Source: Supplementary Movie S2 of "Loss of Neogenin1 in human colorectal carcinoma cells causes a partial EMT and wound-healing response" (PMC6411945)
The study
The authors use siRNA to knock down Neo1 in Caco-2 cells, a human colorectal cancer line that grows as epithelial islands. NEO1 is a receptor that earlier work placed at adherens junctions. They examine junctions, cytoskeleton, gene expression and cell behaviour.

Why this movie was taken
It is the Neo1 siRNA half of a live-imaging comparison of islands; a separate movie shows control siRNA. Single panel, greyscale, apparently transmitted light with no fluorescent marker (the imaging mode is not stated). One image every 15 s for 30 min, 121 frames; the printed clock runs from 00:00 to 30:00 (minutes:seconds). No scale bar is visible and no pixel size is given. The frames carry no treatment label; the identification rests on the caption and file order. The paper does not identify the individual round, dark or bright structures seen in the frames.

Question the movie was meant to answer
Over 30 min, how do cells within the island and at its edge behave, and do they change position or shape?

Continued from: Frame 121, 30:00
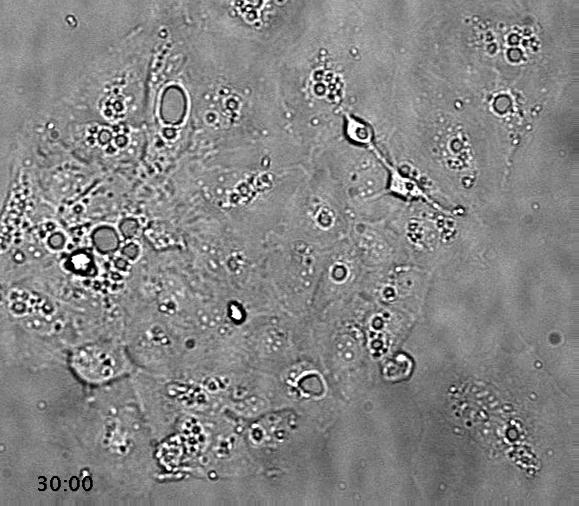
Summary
Caco-2 islands hold together because junctions link neighbours' contractile actin, while edge cells grip the substrate and spread or retract by local actin activity. In this Neo1-siRNA island, cells in the interior and around the large vacuole-like bodies keep their neighbours from 00:00 to 30:00. Slow, nearly continuous remodelling occurs at the edge from the first minutes. On the sparse side, a run of adjoining cells moves outward together. In the cell with the vesicle column, the rim travels about one and a half vesicle widths, half of it by 09:00, and its vesicles follow less far. The lower compact cell's thin process lengthens throughout, nearly doubling the distance from its tip to the vesicle in its cell body, while the strand to its partner survives and grows slightly longer. At the opposite margin, one cell's ridge begins to draw in at about 02:00; its border turns from concave to straight by 07:00 and convex by about 12:45, then rounds further to 30:00, probably through contraction and release of outer adhesion. Inside, a dark line above the large vacuoles sharpens from about 16:15, perhaps a steepening border. Loose bodies drift through; one arrives at 22:00 and lodges at the margin.

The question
The movie answers the descriptive question partly. Interior cells change position little: they show no neighbour exchange or opening gap, only small shifts of droplets and outlines. Edge cells change shape and move more: one compacts, while several neighbours spread or shift outward together. Wholesale migration of island cells is not seen. Faint borders and focus changes limit confidence inside the island, and there is no molecular marker for junctions or actin. In other work, loss of Neogenin in Caco-2 disturbed adherens junctions and lowered junctional tension [PMC4821876], which could loosen an island, but nothing here reports tension. The paper's control-siRNA movie, captioned as stable islands, also shows an edge cell rounding up and local drifts. Typical net movement of tracked features there is about the same as here, if the two movies share a magnification. One island per condition cannot show whether NEO1 loss changes this behaviour; repeats are needed.

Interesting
First, opposite edges behave differently: one cell compacts while a group of neighbours spreads together. Local differences in adhesion and contractility could cause this. I am fairly sure of the movements, unsure of the cause; since a control edge cell also compacts, compaction alone does not point to NEO1. Live actin and paxillin imaging, traction maps and myosin inhibition, in control and Neo1-siRNA islands, would test it.

Second, the lower compact cell's process lengthens behind a small droplet-like body that moves outward from the start, as the neighbour's droplets move the same way. The spreading neighbour may be pulling an attached process, or the process may be extending by itself. Lengthening is clear; attachment is a guess. A membrane label in mixed populations and laser cutting would separate these. The persistent strand to the partner could be checked with tubulin and midbody markers.

Third, beside the large oval vacuole, the lower of two droplet clusters moves up toward the border between them while the upper one slides sideways toward the vacuole, so they end slightly closer. This could reflect contraction across their contact or organelle transport. I am sure of the movement, unsure of the cause. Labelled nuclei, E-cadherin and lipid-droplet dye would distinguish these.

